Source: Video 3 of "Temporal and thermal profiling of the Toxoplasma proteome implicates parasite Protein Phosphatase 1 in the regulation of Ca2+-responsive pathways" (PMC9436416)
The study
The authors use proteomics to look for calcium-responsive proteins in the parasite Toxoplasma gondii, then study one enzyme, protein phosphatase 1 (PP1), in live parasites grown inside human foreskin fibroblasts.

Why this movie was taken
To follow calcium in parasites with and without PP1. Parasites express the calcium sensor GCaMP6f (brighter when calcium rises), shown in a false-colour scale that appears to run from dark blue/purple (dim) to orange/yellow (bright). Zaprinast (500 µM), which inhibits the phosphodiesterases that degrade cGMP, is the stimulus. Three panels, left to right: TIR1 (parental strain, PP1 untagged); PP1-AID + vehicle (PP1 carries a degron tag but is not deliberately degraded); PP1-AID + IAA (auxin, which triggers degradation of PP1). Host cells are not labelled. The printed clock runs from 0 to 258 s, with about 2 s between distinct images. Scale bar 20 µm. A wholly black panel late in the movie probably means that recording has ended.

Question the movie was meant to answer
How do the parasites' calcium signal and behaviour change over time after zaprinast, and do the three conditions differ?

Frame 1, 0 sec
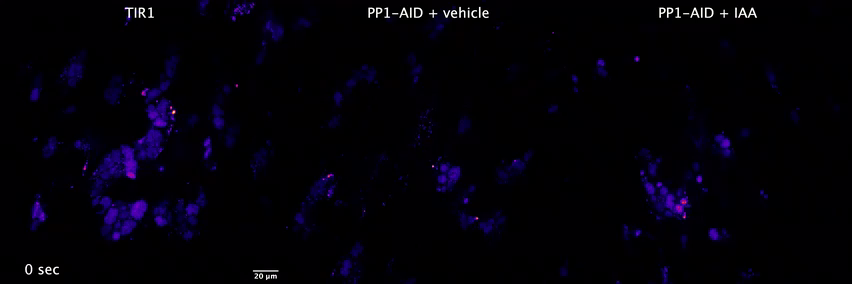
Toxoplasma tachyzoites divide inside a parasitophorous vacuole within a fibroblast, and the clustered patches here are probably such vacuoles packed with sister parasites; the unlabelled host cells are the dark space between them. While replicating, a parasite keeps cytosolic calcium low by pumping it into stores and out of the cell. From other work, leaving the host begins with cGMP: it activates protein kinase G, which promotes calcium release from stores. Calcium then activates kinases such as CDPK1 and CDPK3, driving microneme secretion, which delivers the perforin that breaches the vacuole and the adhesins used for gliding. Zaprinast blocks cGMP breakdown and so pushes this pathway from the top. Removing PP1 asks whether dephosphorylation also shapes the calcium rise or the exit that follows.

At time zero the parasites look at rest in all three conditions: GCaMP6f is dim across most vacuoles, which remain compact. A few vacuoles are moderately brighter, perhaps from more sensor, thicker parasite stacks or slightly higher calcium. The small intense specks, present in every panel, could be isolated or dying parasites or debris. Because parasite number and starting brightness differ among fields, each condition is best judged against its own baseline.

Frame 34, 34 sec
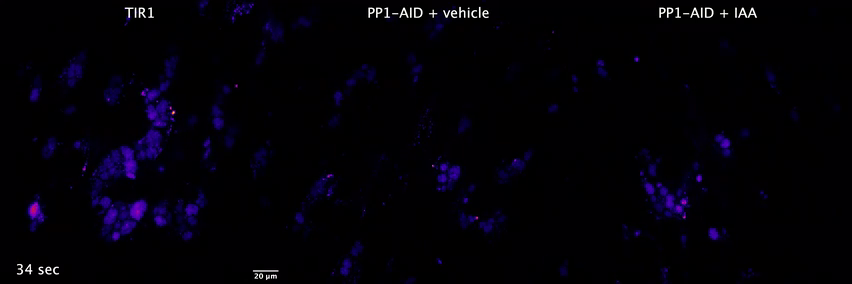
The first parental (TIR1) parasites now release calcium into their cytosol, while those in both PP1-AID panels remain near baseline. For about 28 s every vacuole holds steady. Then, within roughly 6 s, GCaMP6f brightens sharply across most of one small vacuole at the field's edge and more weakly in one large vacuole of the main cluster. A quiet lag followed by a steep rise suggests a threshold: cGMP probably has to build up and activate protein kinase G before stores open, after which calcium may promote its own release. The movie does not mark when zaprinast arrives, so the true delay is unknown.

Neighbouring vacuoles stay dim, so each seems to reach threshold independently. Sister parasites within one vacuole may fire together because, in other work, they share cytoplasm through the residual body. The responding vacuoles keep their outline, so calcium rises before any visible exit. With only two responders, a PP1 effect cannot yet be judged.

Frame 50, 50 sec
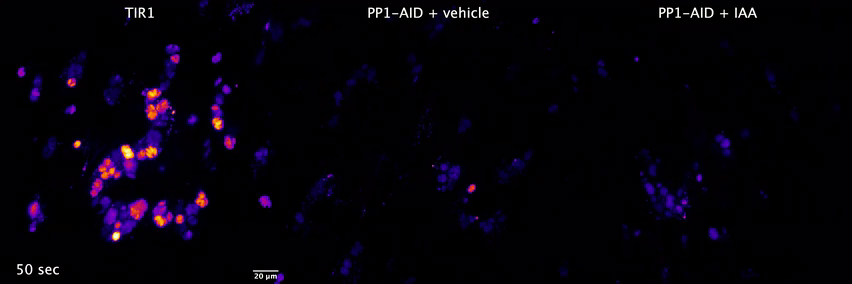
Calcium release now sweeps through the parental population: within about 16 s many TIR1 vacuoles cross threshold, most of them in the last 8 s. They fire in scattered order rather than as a wave across the host cells, so each vacuole probably reaches its own cGMP/protein kinase G threshold. Within several vacuoles one parasite leads and its sisters follow within about 4-6 s, consistent with coupling through the residual body, though similar cGMP timing could also explain it. Early responders stay bright, so release outpaces pumping. The large vacuole noted at 34 s makes its main rise only after 46 s, so its weak signal then was probably not full release.

In PP1-AID + vehicle one small vacuole clearly rises, from about 42 s; PP1-AID + IAA stays near baseline. The vehicle lag hints that the degron tag or leaky degradation already weakens PP1, though field or drug-delivery differences are possible. Most responding vacuoles remain compact, with no clear exit.

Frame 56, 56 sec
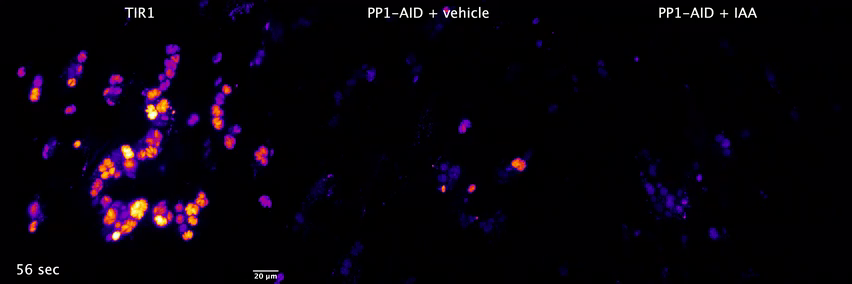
Calcium release has now recruited most parental vacuoles, while PP1-AID + vehicle parasites are only beginning to fire. In TIR1, several vacuoles that were dim at 50 s brighten strongly within about 4-6 s. The large rosette in the lower cluster climbs from intermediate to near the top of the scale by 54 s, and other early responders hold high. This plateau suggests that continued release, perhaps with calcium entry, balances pumping, though sensor or display saturation could hide further change. A minority of TIR1 vacuoles remain dim.

In vehicle, a second vacuole goes from near baseline to bright between 52 and 56 s, and a few others start to rise. Its rise is about as steep as the parental ones, so the lag probably lies in reaching threshold rather than in release itself, although one vacuole is thin evidence. PP1-AID + IAA parasites remain near baseline, consistent with PP1 loss delaying release further. Responding rosettes stay compact, so parasites have not visibly begun to exit.

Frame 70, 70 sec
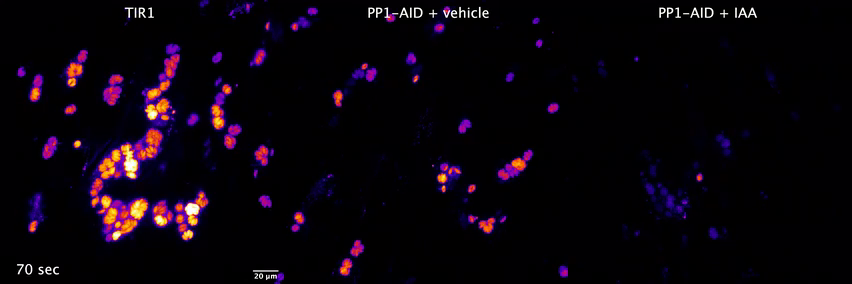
PP1-AID + vehicle parasites now make the calcium release that the parental line made about 15-20 s earlier. About half of the vehicle vacuoles that will fire have done so by 70 s, most of them between 58 and 68 s and in scattered order. Their rises are again steep, supporting a delay in reaching threshold, probably from partly weakened PP1. Some are less stable than parental plateaus: the vacuole noted at 56 s dips by 60 s, then brightens again with its neighbours by 62-64 s, and one at the field edge flares and dims. Pumping may briefly outpace release there.

TIR1 recruits nearly all its remaining vacuoles. Two already bright ones surge further, one at 66 s and one at 68-70 s, so calcium can rise in two steps and the display had not hidden all change. Beside the second, the bright vacuole that fired early loosens from about 68 s into an irregular string of parasites, the first sign of motility and vacuole breakdown. Its neighbours surge in the same seconds, so damage to the shared host cell might be letting calcium in, though this is a guess. Another vacuole dims after 64 s, through calcium clearance, sensor loss or movement out of focus.

In PP1-AID + IAA, only one small body brightens clearly, by slow steps from about 62 s; the other vacuoles have not fired, strengthening the case for delay upon PP1 depletion.

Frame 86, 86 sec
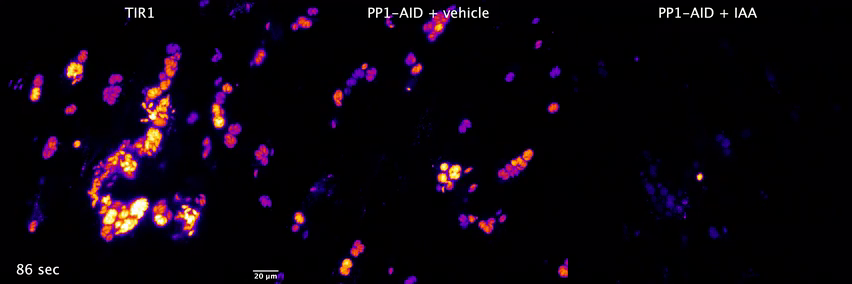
Parental parasites now turn the calcium signal into motility and break out of several vacuoles. The vacuole that loosened at 68-70 s has separate parasites around it by 72-74 s, while the surging rosette beside it stays packed. From about 74-78 s, sisters in other TIR1 rosettes separate into individual slender cells, and by 86 s the bright rosette at one end of the lower cluster, the curved chain and part of the upper cluster have all loosened. This comes about 20-40 s after these rosettes fired, time that secretion of micronemes, perforin damage to the membrane and motor activation could occupy. The rosette that surged at 66 s opens about 10 s after that second rise. Many parasites stay near their old vacuoles, so exit from the host cell is uncertain. Other rosettes brighten further yet stay packed.

PP1-AID + vehicle is still recruiting, but its first parasites also leave: a small bright pair splits and slides away at 80-84 s, and a slender cell emerges from the central group at 82-84 s. The central rosettes then surge toward the top of the scale at 84-86 s.

In PP1-AID + IAA, the same small body jumps at 80-82 s and stays bright. The other vacuoles slowly fade rather than rise; isolated specks fade alongside, so this is probably bleaching, not falling calcium.

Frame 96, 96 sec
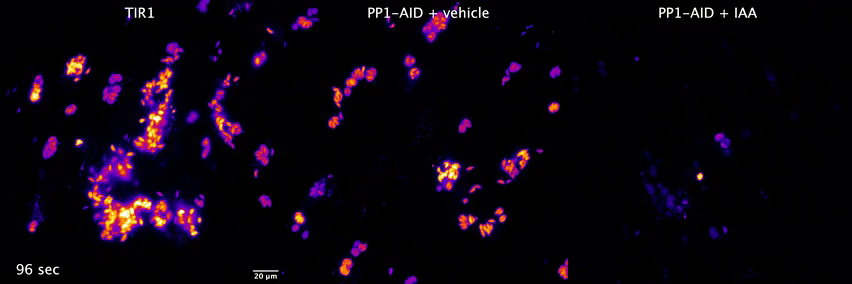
PP1-AID + vehicle parasites now break out of many vacuoles, roughly 10-15 s after comparable parental ones. Between 88 and 96 s, sisters in the elongated vacuole, the lower chain and finally the bright central rosettes separate into slender cells, the last about 10 s after their surge. The delay is no longer than the lag in their calcium rise, so the steps after calcium (microneme secretion, motor activation) probably run at near-normal speed. A modestly bright pair loosens too, so exit does not seem to need the highest GCaMP6f signal. Meanwhile, the upper arc makes its main rise only at 92-94 s.

In TIR1, breakout spreads: the compact upper rosette disperses by 92-94 s, followed by the side chain and parts of the brightest lower rosettes. Haze around the curved chain probably reflects parasites leaving focus. Several isolated vacuoles hold moderate calcium yet stay packed.

In PP1-AID + IAA, the first larger group responds: one of its three vacuoles climbs steeply from moderate dimness at 92-96 s, its neighbour follows within about 2-4 s, and the third stays dim. Release is therefore delayed rather than abolished; most other vacuoles have not fired.

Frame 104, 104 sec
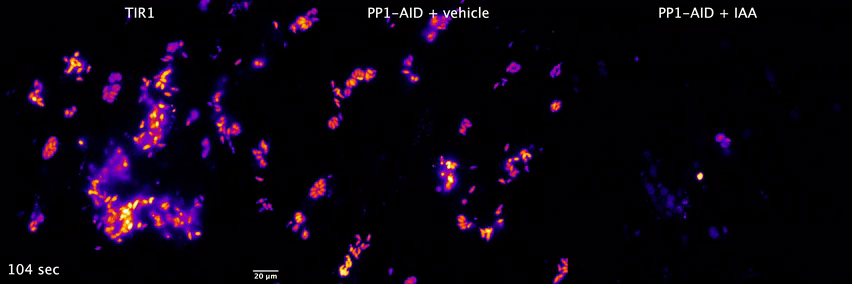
Breakout now dominates both PP1-competent panels, even as the last vacuoles release calcium. In TIR1, the elongated edge vacuole splays into single parasites by 100 s, the lower cluster and the base of the upper cluster thin into separate cells, and small, only moderately bright vacuoles loosen too. This again suggests that maximal GCaMP6f signal is not required. Growing haze around the curved chain fits parasites leaving focus, although sensor leaking from damaged cells is possible. One oval vacuole brightens yet stays packed.

In PP1-AID + vehicle, the central rosette and elongated vacuole scatter further, and a lower pair disperses by 104 s. A dim vacuole fires over about 6 s and remains compact. The upper arc's lower end loosens about 10 s after its main rise; perhaps protein kinase G had already primed secretion through its calcium-independent lipid arm, known from other work.

In PP1-AID + IAA, the first responding group has barely brightened further and stays intact, so PP1 loss may slow the rise as well as delay it.

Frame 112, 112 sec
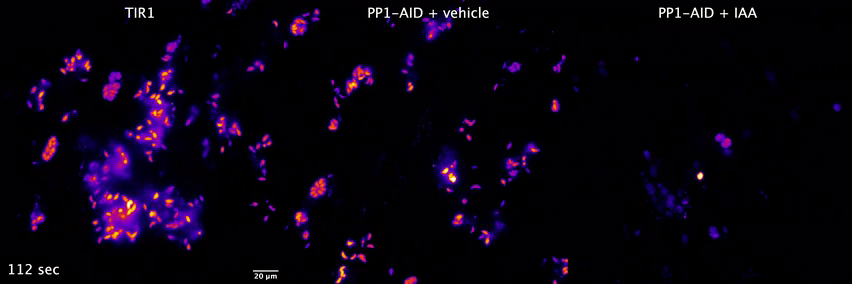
Parental parasites now empty their large vacuoles: between 104 and 112 s the dense core of the brightest lower rosette loses its packed cells, leaving separate slender parasites around a diffuse glow. The upper cluster thins in the same way. The glow fills broad areas with fairly distinct edges. Out-of-focus parasites could contribute, but those edges also suggest GCaMP6f spilled from torn residual bodies or damaged parasites and held inside the host cell, so my earlier out-of-focus explanation is less secure. Many freed parasites stay bright, so calcium remains high during motility, while the oval vacuole stays packed.

In PP1-AID + vehicle, the elongated vacuole scatters further, a small moderately bright vacuole splits by 108-112 s, and the central rosette is reduced to a few bright cells. One bright rosette stays intact, so high calcium does not ensure prompt exit.

In PP1-AID + IAA, a second small body near the field's edge jumps to moderate brightness at 104-106 s, and one part of a larger lower vacuole begins to rise from about 108 s. The first responders remain compact and most of the rest have not fired, still consistent with delayed release that is often partial at first.

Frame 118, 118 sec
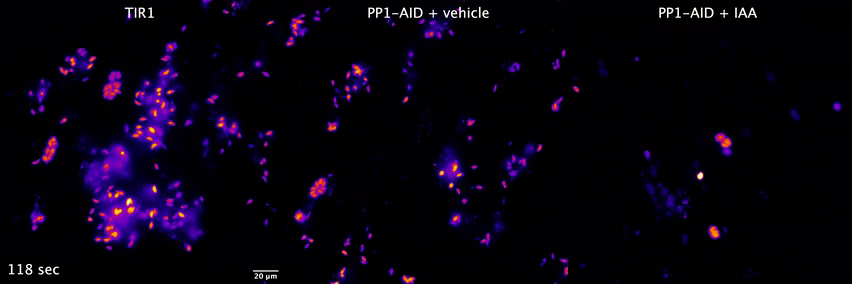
PP1-depleted vacuoles now make a strong, abrupt calcium release. In PP1-AID + IAA, the lower vacuole, partly raised since 108 s, jumps to bright between 112 and 116 s. The dim third member of the first group climbs steeply over the same seconds while its two brighter neighbours gain only a little. A single parasite near the field's edge and another distant vacuole also brighten from about 114-116 s. That speed weakens my 104 s suggestion that PP1 loss slows the rise: after a weak prelude, release here can be fast, so the main defect is probably in reaching threshold, more than a minute after most parental vacuoles. Residual PP1 could explain these responders. They remain compact, and most others have not fired.

In TIR1, freed parasites keep dispersing; one glides from the upper cluster's base into the cell-free gap at roughly 1-1.5 µm/s. Around the curved chain, parasites disappear while the glow keeps its outline, favouring spilled sensor over defocused cells. The oval edge vacuole starts to loosen.

In vehicle, the upper arc breaks into separate cells, while the bright rosette stays packed.

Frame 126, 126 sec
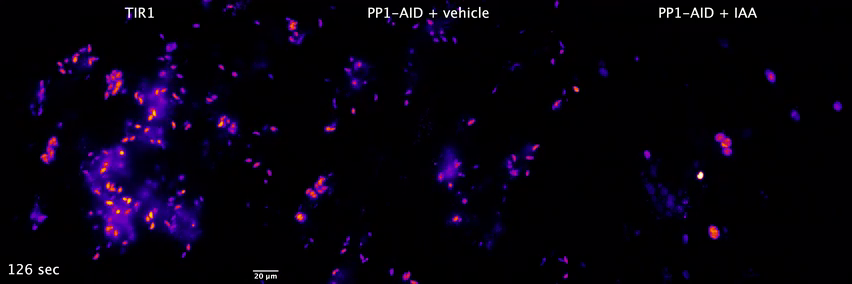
PP1-depleted parasites add further calcium responders but have not yet broken out. In PP1-AID + IAA, an upper vacuole near background at 120 s rises over about 4 s, again a fast rise after a long lag. Not every release is so abrupt: a vacuole near the opposite edge and the distant one that began at 116 s climb gradually across this interval. The two earlier strong responders dim slightly, perhaps because pumping now outpaces release, and both stay compact. They fired only about 10 s ago, too recently to conclude that PP1 loss blocks exit. Most vacuoles of the dim cluster have not fired.

In PP1-AID + vehicle, the holdout rosette finally opens into separate slender cells by 124-126 s, so its high calcium preceded a delayed exit rather than a failed one. The central rosette loses its last bright parasites, leaving a persistent glow, as in the parental line; this fits sensor spilled into host cytoplasm.

In TIR1, the tightly packed rosette beside the upper cluster sheds parasites and loosens from 122 s. The glider in the gap pauses and then fades, and a bright parasite below it dims from about 122 s, through calcium clearance or loss of focus.

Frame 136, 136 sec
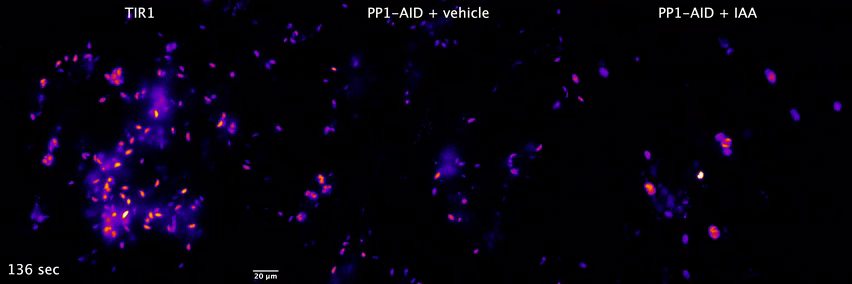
The first PP1-depleted parasite now moves. In PP1-AID + IAA, the single bright cell near the field's edge, quiet in place until about 128 s, turns and then glides away at roughly 1.3 µm/s by 132-136 s. A small neighbour just beside it fires as it leaves. So depleted parasites can still convert calcium into motility, at least where residual PP1 may persist, but no multi-parasite vacuole has opened. Recruitment continues: one member of the dim group rises at 130-136 s, again a rapid release after a long lag, and several peripheral vacuoles climb, some gradually. Its neighbours stay dim, so threshold is probably still reached vacuole by vacuole. The lower strong responder regains its brightness by 128 s, so its earlier dip was not lasting calcium clearance. It and the other strong responders remain compact about 20 s after firing, though some PP1-competent rosettes also waited this long.

In TIR1, the oval edge vacuole separates into two groups, while other freed parasites move along and into the cell-free gap, many still bright. One parasite in the lower cluster becomes intensely bright at 134 s, through a fresh calcium surge or better focus.

In PP1-AID + vehicle, a rosette near the field's edge scatters from about 130 s. The upper vacuole's glow fades as its parasites leave, whereas the central glow persists, perhaps because spilled sensor is retained differently between host cells.

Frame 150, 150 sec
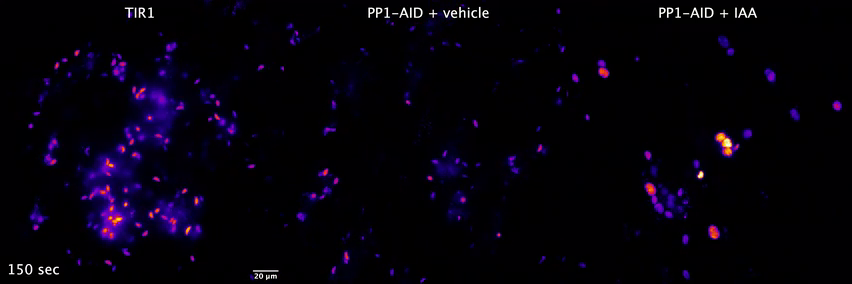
PP1-depleted parasites now make their strongest calcium release so far and begin to leave a vacuole, while both PP1-competent populations fade as they disperse. In PP1-AID + IAA, the first responding group surges from 140 to 142 s, and all its visible members are bright by 144 s, the central one at the top of the scale. A parasite appears at the flank of this surging vacuole by 144-146 s and has pulled clear of it by 150 s. Surge and first escape thus come within seconds of each other, so the larger rise could drive exit or partly result from membrane damage that lets calcium in. Parental and vehicle rosettes made similar second rises before opening, and zaprinast gave two calcium peaks before vacuole rupture in other work (PMC4850295), so the two-step pattern is not special to PP1 loss; the long gap between steps is. Other responders only dip briefly and stay raised. A vacuole near the edge completes a slow climb of about 30 s, and one beside the surging group fires from about 142 s.

In TIR1, the small rosette beside the upper cluster finally splits into separate cells, and many freed parasites dim, through calcium clearance or loss of focus. In vehicle, more parasites separate, and the central glow I called persistent now fades, perhaps as spilled sensor dilutes.

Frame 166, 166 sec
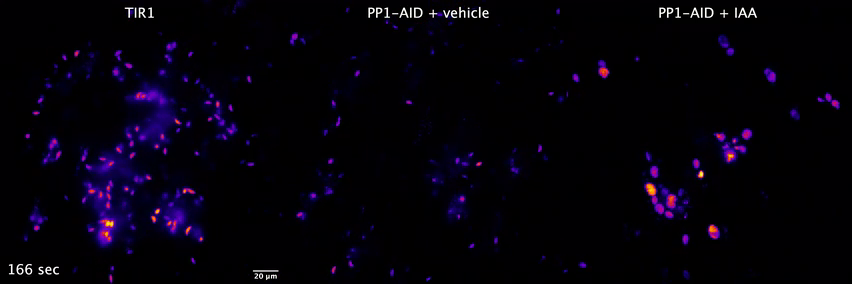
PP1-depleted parasites now empty a whole vacuole group for the first time. In PP1-AID + IAA, the central member of the group that surged at 140-144 s splits from about 152-154 s, then the group fans out and dims into separate cells by 166 s. Breakout comes about 10-20 s after the large surge, much as in PP1-competent rosettes that surged, but nearly 40 s after the strong rise at 116 s, suggesting that the earlier rise was insufficient or too brief. A modestly bright vacuole near the field's edge also splits, from about 158 s, so PP1 loss delays exit without abolishing it, although residual PP1 may help. The strong lower responder remains compact about 50 s after firing, and the small body bright since 82 s has not dispersed either, so exit can still be slow. In the dim group, another vacuole fires from 154 to 160 s.

In TIR1, freed parasites keep shifting, some in a line that may be a shared path, while the glow around the curved chain fades. Vehicle parasites grow dimmer and sparser, through calcium clearance or departure from focus.

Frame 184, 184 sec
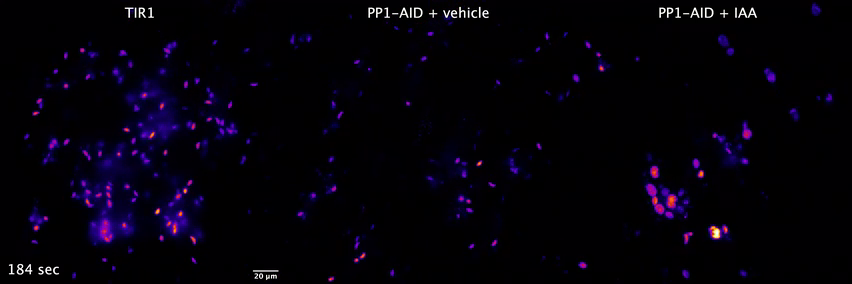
PP1-depleted parasites continue a late, vacuole-by-vacuole breakout. In PP1-AID + IAA, the bright vacuole near the edge, which had climbed slowly from 120 to 150 s, elongates by about 172-174 s as its small neighbour brightens, opens into a row of slender cells by 178 s, and separates by 184 s. It opens from a long plateau, with only a slight rise at 170 s. The strong lower responder, compact since firing near 116 s, releases a dim parasite at 170-172 s; only then, at 174-176 s, do the remaining parasites surge to the top of the scale, and by 184 s they divide. Here the surge follows the first escape, so it cannot have triggered it; calcium entering once the vacuole or host cell is breached is a likely cause, though faster release from stores is possible. A small isolated vacuole below also opens, at about 178-180 s, with only moderate signal. The dim group now holds several moderately to strongly bright vacuoles, yet they stay packed.

In TIR1, freed parasites keep moving while the brightest pair in the lower cluster dims and the surrounding glow thins. One row of four barely moves, so my suggested shared path is doubtful there; those cells may be stalled or confined. Vehicle parasites remain sparse, with little new calcium release.

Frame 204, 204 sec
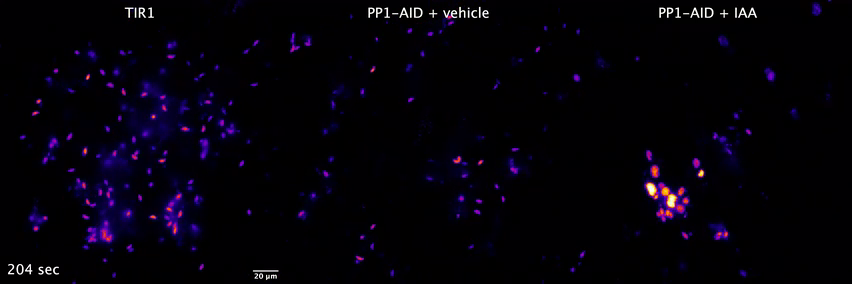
PP1-depleted parasites now bring most of the formerly dim group through a strong second calcium rise, and the first of its vacuoles open. In PP1-AID + IAA, these vacuoles hold low to moderate GCaMP6f until about 190 s. A central one then climbs steeply by 194 s and dimmer neighbours follow within seconds. One small vacuole at the group's margin stretches into slender cells at 196-198 s, and the larger edge vacuole beside it, which had been fading, nears the top of the scale by 202-204 s. Another marginal vacuole splits by about 200 s at only moderate signal. First exits and new surges are thus interleaved within a group probably sharing a host cell, which fits calcium entering after the host membrane is damaged; a shared approach to threshold is the alternative. The lower responder separates and dims by 200-204 s, and the row near the edge disperses further. A few peripheral vacuoles remain dim.

In TIR1, freed parasites keep moving, and the dense knot in the lower cluster sheds more cells. The stationary row of four loses its alignment between 200 and 204 s, so those parasites were not permanently stalled. Vehicle parasites stay sparse; one central cell brightens near 200 s, perhaps a renewed calcium pulse or better focus.

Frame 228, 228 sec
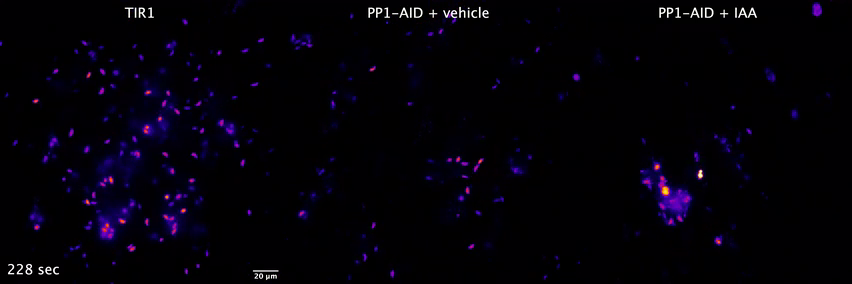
PP1-depleted parasites now complete their largest breakout: the formerly dim group turns its second calcium rise into exit. In PP1-AID + IAA, the bright central rosette becomes irregular at 206-208 s and splays into separate parasites by 210-214 s; the edge vacuole sheds its first cells at about 210 s and breaks up by 214-220 s. A diffuse glow ringed by separate parasites is left by 224-228 s. Exit thus follows the strong rise by roughly 10-15 s, similar to PP1-competent rosettes after their own surges. PP1 loss therefore probably delays mainly the build-up to full release, rather than secretion and motility afterwards. The glow resembles that in the other panels and may be spilled sensor or parasites out of focus.

The response remains uneven: one rounded member of the group stays bright and compact. The small body that was the earliest depleted responder, bright since about 82 s and dimmer by 182-190 s, surges again to the top of the scale by 212 s and still does not disperse, so strong calcium alone does not guarantee exit. A peripheral vacuole only begins to brighten around 216-220 s.

In TIR1, freed parasites keep moving with calcium still raised; vehicle changes little.

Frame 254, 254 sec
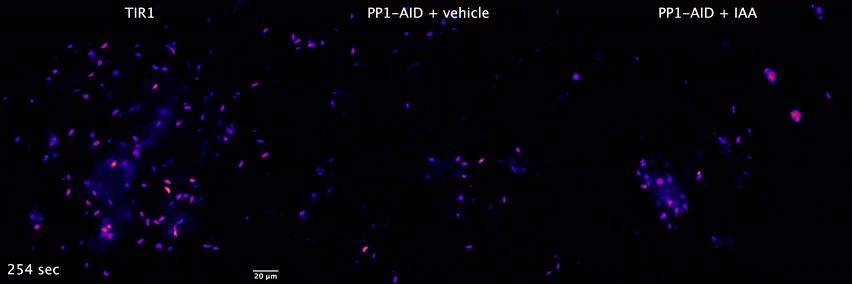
PP1-depleted parasites finish emptying the large group while two vacuoles that responded earlier but never opened raise calcium again. In PP1-AID + IAA, the bright, compact member noted at 228 s loosens from about 236 s, and by 254 s separate parasites of moderate GCaMP6f signal surround a fading glow. The small body beside the group drops from the top of the scale between 230 and 234 s while its two cells stay in place, through calcium clearance or loss of sensor rather than departure. The last cells of the lower responder drift apart by about 240 s. The two distant vacuoles, which first rose at about 116-124 s and had since faded, climb again: one irregularly from about 230 s, the other steeply between 236 and 242 s. Both remain compact more than two minutes after their first response, so a first rise does not commit PP1-depleted parasites to exit, and calcium can be cleared and released again even with zaprinast present.

In TIR1, freed parasites still move with raised calcium; one bright cell changes from a round, end-on profile to a slender one as it shifts, probably tipping over to glide. A small cluster nearby barely disperses. Vehicle parasites stay sparse, with a few still moving.

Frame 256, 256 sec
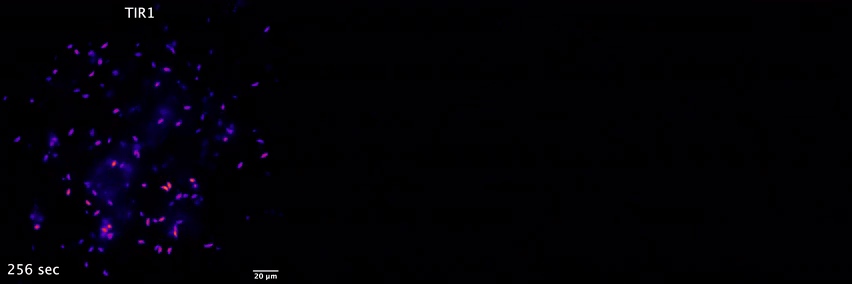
Parental parasites remain motile with raised calcium more than three minutes after most of them fired: over these 2 s, some freed TIR1 cells shift or turn slightly and many keep a moderate to bright GCaMP6f signal. With zaprinast presumably still blocking cGMP breakdown, protein kinase G probably keeps driving release or entry against pumping.

Both PP1-AID recordings end here; their sudden, complete blackness is not calcium loss. The two PP1-depleted vacuoles on a second rise were still compact at 254 s, so whether they would exit is unknown.

Taken together, these fields suggest that PP1 helps parasites reach and sustain full calcium release. Half of the responding parental vacuoles had risen by about 50 s, of the vehicle ones by about 70 s and of the depleted ones by about 145 s. Depleted vacuoles often showed a weak, slow or interrupted first rise, yet many broke out, usually within about 10-20 s of a strong one. PP1's targets are not shown: it could act on cGMP signalling, store release, calcium entry or pumping. One field per condition cannot establish how large the effect is.

